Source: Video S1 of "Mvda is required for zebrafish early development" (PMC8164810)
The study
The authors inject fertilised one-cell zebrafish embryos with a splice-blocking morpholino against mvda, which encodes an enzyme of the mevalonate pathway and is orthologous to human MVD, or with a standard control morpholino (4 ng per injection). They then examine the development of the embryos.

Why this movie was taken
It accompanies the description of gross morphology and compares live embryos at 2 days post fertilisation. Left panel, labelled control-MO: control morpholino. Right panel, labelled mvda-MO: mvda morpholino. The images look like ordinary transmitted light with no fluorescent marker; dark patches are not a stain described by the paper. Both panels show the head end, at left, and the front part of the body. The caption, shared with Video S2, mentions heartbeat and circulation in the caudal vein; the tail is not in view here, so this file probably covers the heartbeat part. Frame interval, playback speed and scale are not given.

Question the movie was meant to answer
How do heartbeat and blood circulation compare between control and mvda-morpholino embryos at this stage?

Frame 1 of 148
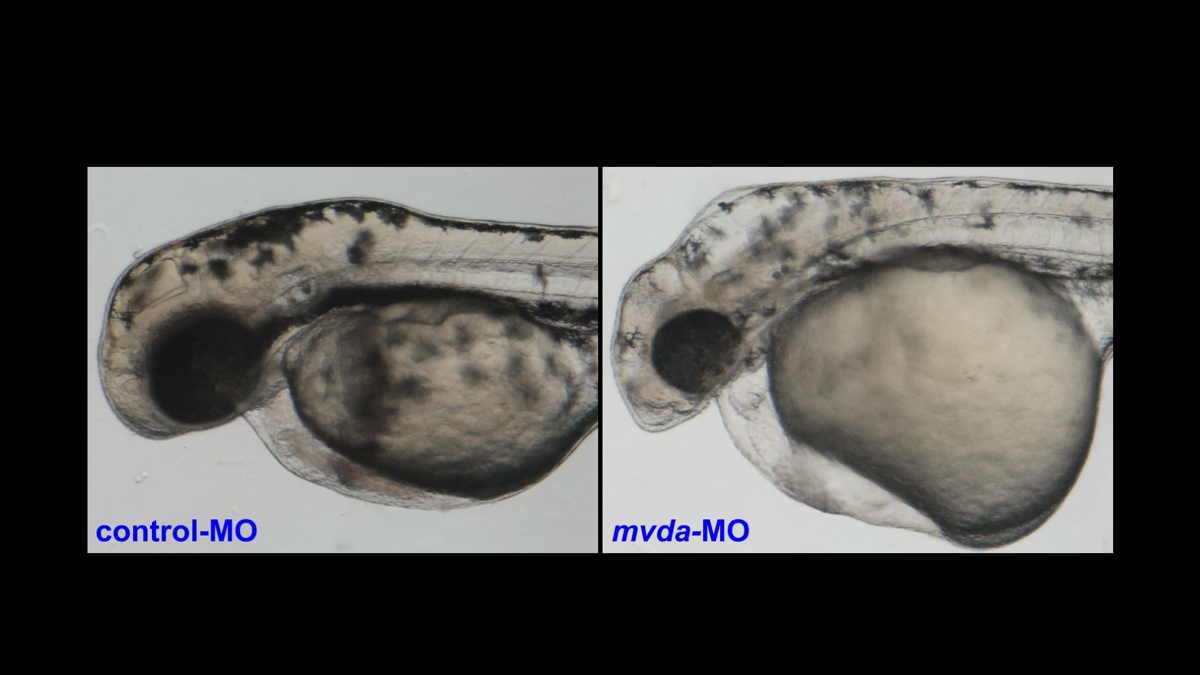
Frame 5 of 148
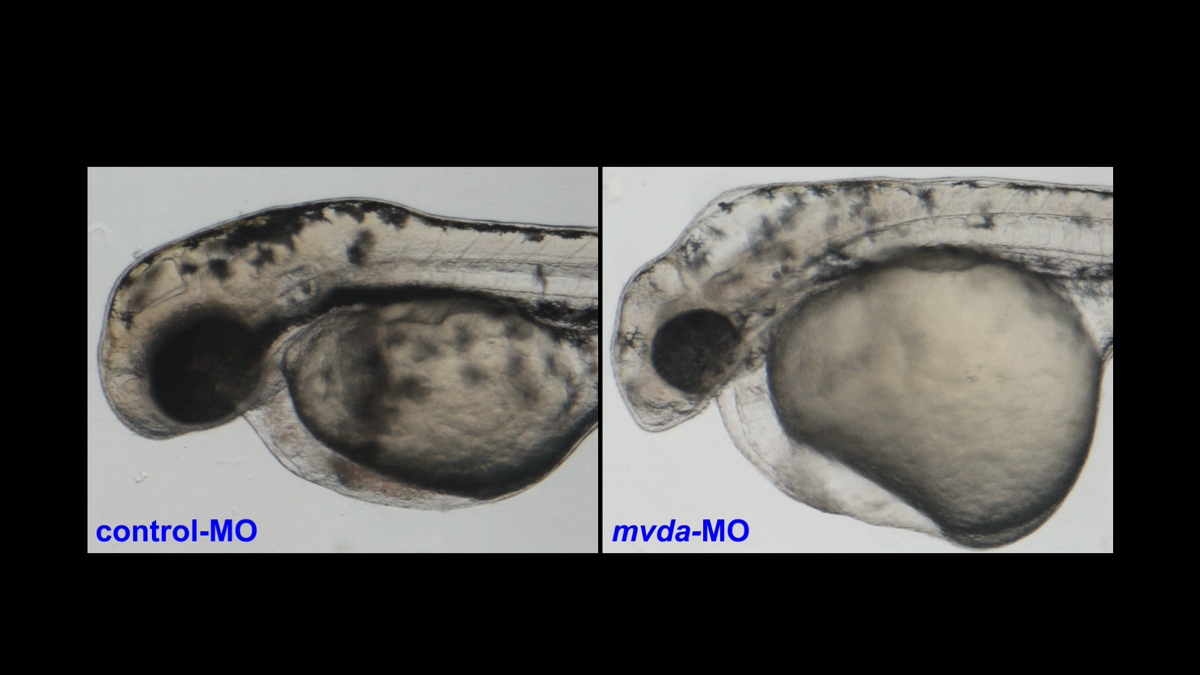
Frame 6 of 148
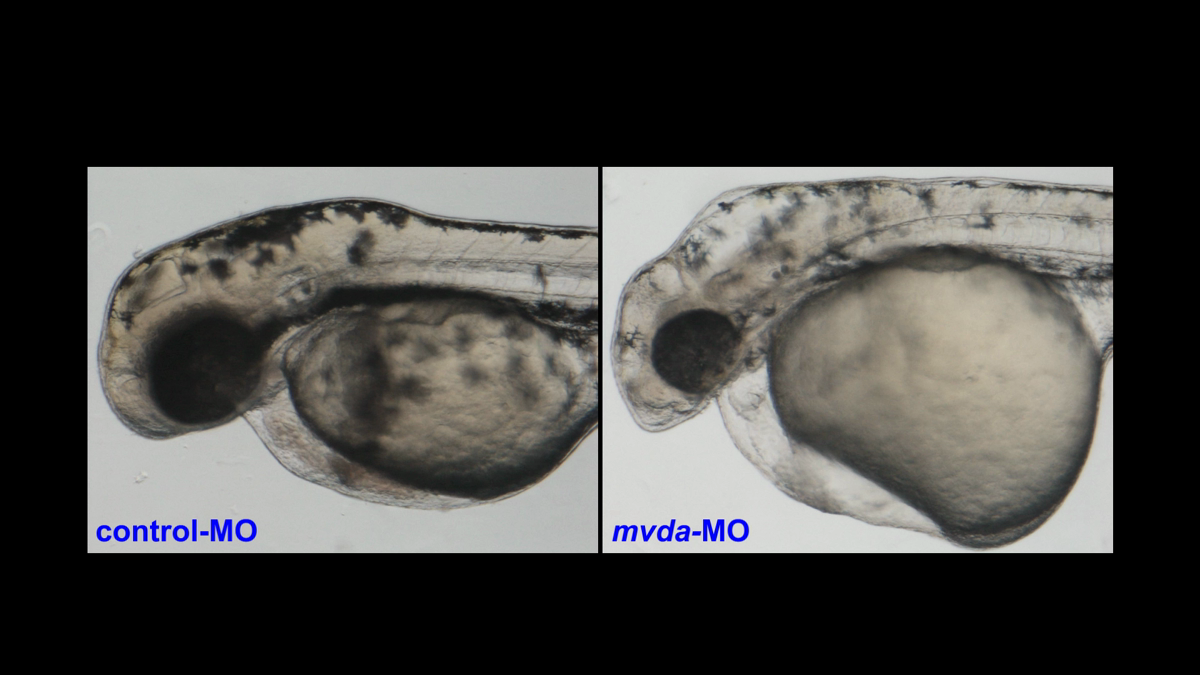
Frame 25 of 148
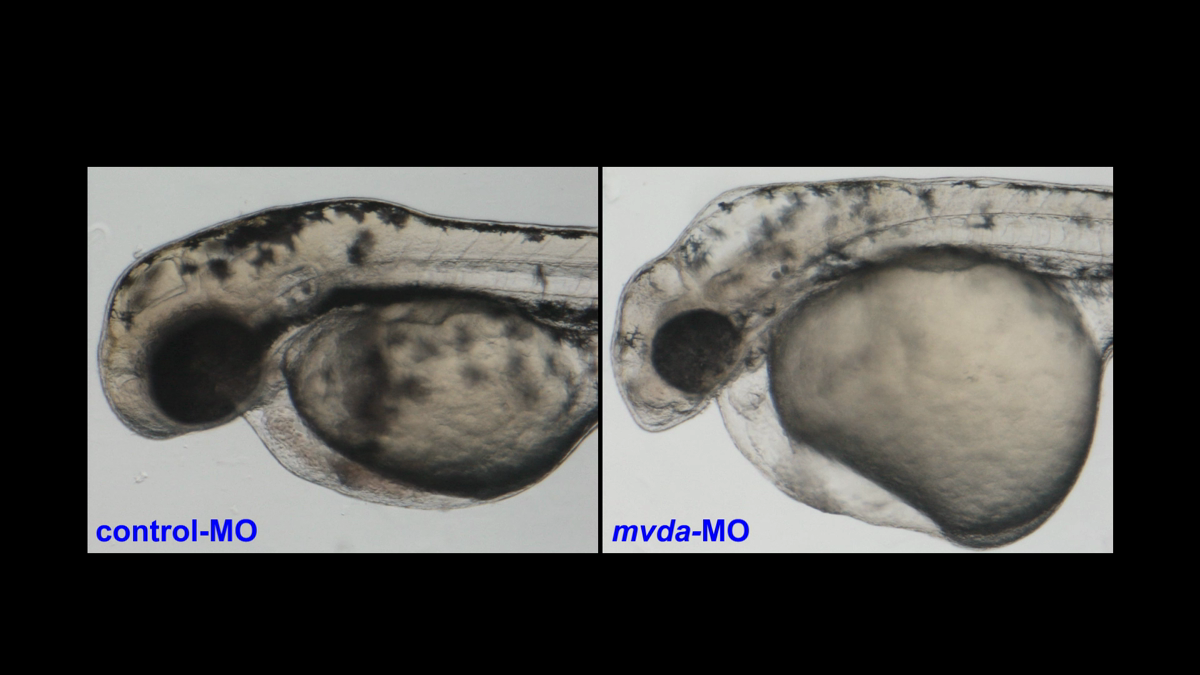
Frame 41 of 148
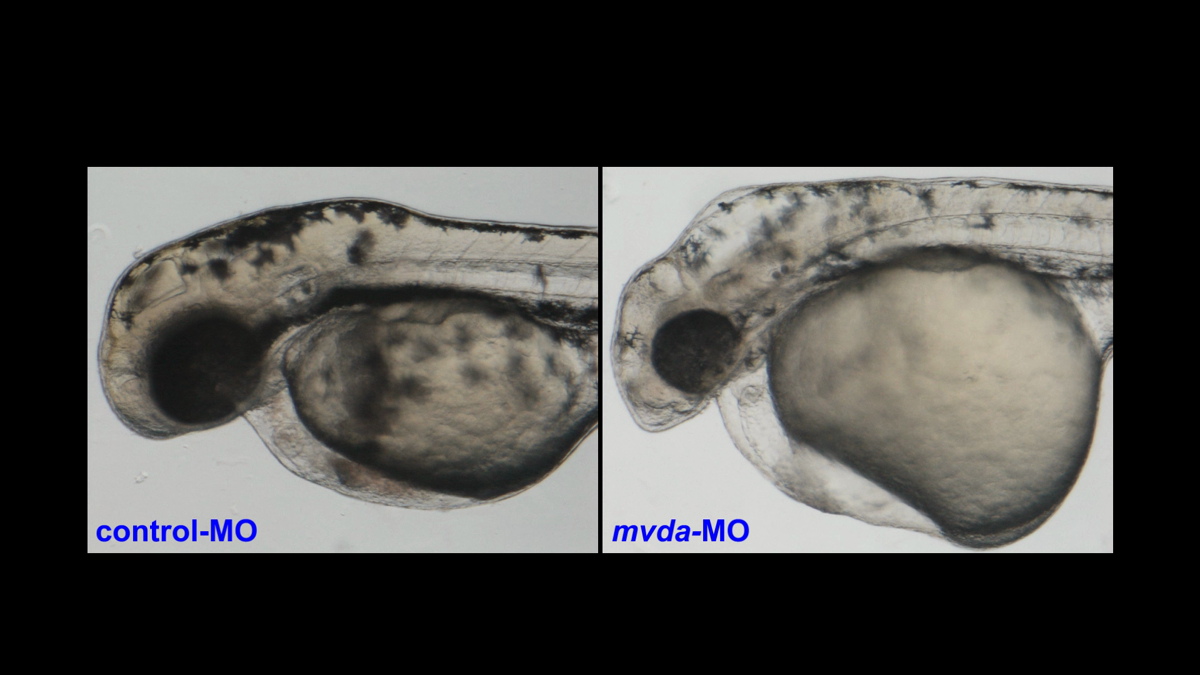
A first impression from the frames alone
The heart beats persistently, with chambers alternating, but carries no visible erythrocytes. Seen: the head-end chamber repeatedly rounds up, tightens to a ring and rounds up again, while the yolk-side wall moves oppositely. Both chambers and the inflow stay pale, and no cells move in the visible trunk or over the yolk. Established: weak output, few erythrocytes, or unlumenised or leaking vessels can each separate a beat from visible blood transport, and loss of forward flow secondarily removes venous return. Inference: pacemaking and conduction are largely spared, so the failing step is probably blood supply, vessel patency or net output. The chambers may be shuttling clear plasma back and forth. The movie does not separate these.

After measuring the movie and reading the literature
Heart beats, but blood stays in the tail
In one zebrafish embryo with reduced mvda the heart beats throughout the movie but no moving blood cells can be detected, and the companion movie shows a motionless brownish mass in the tail that is probably stalled blood.

What could not be tested comes first. There is one morphant head and one morphant tail, possibly the same animal, with no tracer, haemoglobin stain or rescue. The cause of the failed transport is therefore not shown.

What is seen is a heart that goes on beating. After duplicated frames are removed, I count 36 beats in 116 distinct frames, 28 of 35 intervals being three frames and none longer than five. The ventricle closes to a ring and rounds up again. The neighbouring chamber's wall moves in the opposite sense near the ventricle (rho up to 0.81), but not measurably further down, where the detector often locked on a static edge. A phase estimate did not show simple opposition either. Alternation is thus only partly confirmed, and sampling is too coarse for rate or conduction.

No transported cells are detected. Outside the heart, 0 of 118,746 morphant pixels fluctuate above threshold, against 1,497 of 98,283 in the control, where the pattern follows vessels. Simulated cells as dark as the control's would have been detected at one per frame; faint sparse cells would not. Morphant chambers are about as colourless as oedema fluid. Their contents change less between matched beats than the control's, though control matches were poorer.

The first reader left open whether blood was missing or undelivered. In the companion movie a granular brownish mass lies behind the cloaca and moves no more than muscle, while control vessels stream. The authors circle it as blood accumulation. I infer that erythrocytes exist but are stalled, at about 70%. Against this, relative to its density the patch is no redder than muscle, so colour alone is not proof. Total absence of erythrocytes is less likely, a reduced number is open.

Which step fails remains unresolved. Missing intersegmental vessels and caudal loops favour a vessel fault; oedema and limited atrial wall movement allow weak pumping. Plasma shuttling is invisible here. Non-specific morpholino injury is open, as the authors concede for apoptosis.

The paper reports oedema, blood accumulation and 'abnormal' heartbeat and circulation, without separating a persistent beat from absent transport. The nearest case I opened, VE-cadherin knockdown, has a regular beat, no circulation and accumulated blood cells; slc39a5 loss is similar. What is left is one more example of a familiar phenotype. Tracer injection into the heart plus haemoglobin staining would decide between the causes.

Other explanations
1. Severe lack of erythrocytes as sole cause, about 10%. For: pale heart, and patch colour not specific. Against: stationary granular mass in tail and the authors' label. Reduced number in addition is untested.

2. Weak or to-and-fro pumping, about 30%. For: oedema, large pale chamber, wall movement detected only near the ventricle, heart apoptosis at 4 dpf. Against: large ventricular shape change at each of 36 beats. Plasma shuttling cannot be seen in this movie.

3. Vessel not patent or not joined to the heart, about 45%. For: ISV and CVP defects; VE-cadherin morphants look alike. Against: axial vessels appear present in Fig. 4; lumen untested.

4. Delay or non-specific morpholino injury as upstream cause, about 35%, compatible with 2 and 3. For: small eye, large yolk, single morpholino, no rescue or tp53-MO, general apoptosis. Against: control morpholino embryo normal.

5. Imaging artefact, about 5%. Duplicates removed; spike-in shows control-like cells would be detected. Sparse, faint cells are not excluded.

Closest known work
PMC2685470 (opened by passages), nearest: VE-cadherin morphants. Same: regular beat, no circulation, blood cells accumulating in trunk vessels/blood island, oedema at 48 hpf, excess sprouting. Differs: another gene; dye injection done; heart not joined to common cardinal vein.

PMC7653363 (opened by passages): slc39a5 loss. Same: normal heart rate, pale heart, red cells in CVP, fewer loops. Differs: zinc mechanism, normal red cell number shown, rescue and mutants.

PMC2808391 (opened by passages): VE-cadherin morphants, red cell mass unchanged, erythrocytes pooled, looping impaired. Differs: cardiac cause argued.

PMC3463525 (opened by passages): gata4 morphants, beating but badly looped heart without flow by 4 dpf, abnormal caudal plexus. Differs: circulation present at 28 hpf, red cells reduced.

PMC8164810 (source, opened): has the pieces. Left as new: only the explicit beat-without-transport description in one mvda morphant. Searches 19, 20, 22, 24, 33 found no zebrafish mevalonate paper describing it; source refs 21-23 (statins) were not opened, so this is not exhaustive.

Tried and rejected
Heart-rate comparison: rejected, under three distinct frames per beat and unknown timing. Alternation by PC1 gave rho -0.28; PC1 and ventricle brightness agree only at -0.61. Edge detector of a check saturated at its window limit; redone in a check, where several lower rows locked on a static edge. Cross-spectrum phase -25 deg is against simple opposition but the windows share moving structures. Morphant 'brightness' at a yolk background also showed a periodic component (peak/median 52 against limit 12): small motion or compression coupling, PC1 only 0.11 of variance; cause not tested. Unregistered tail map seemed active in the morphant; gone after registration. Patch colour relative to density is no redder than muscle.

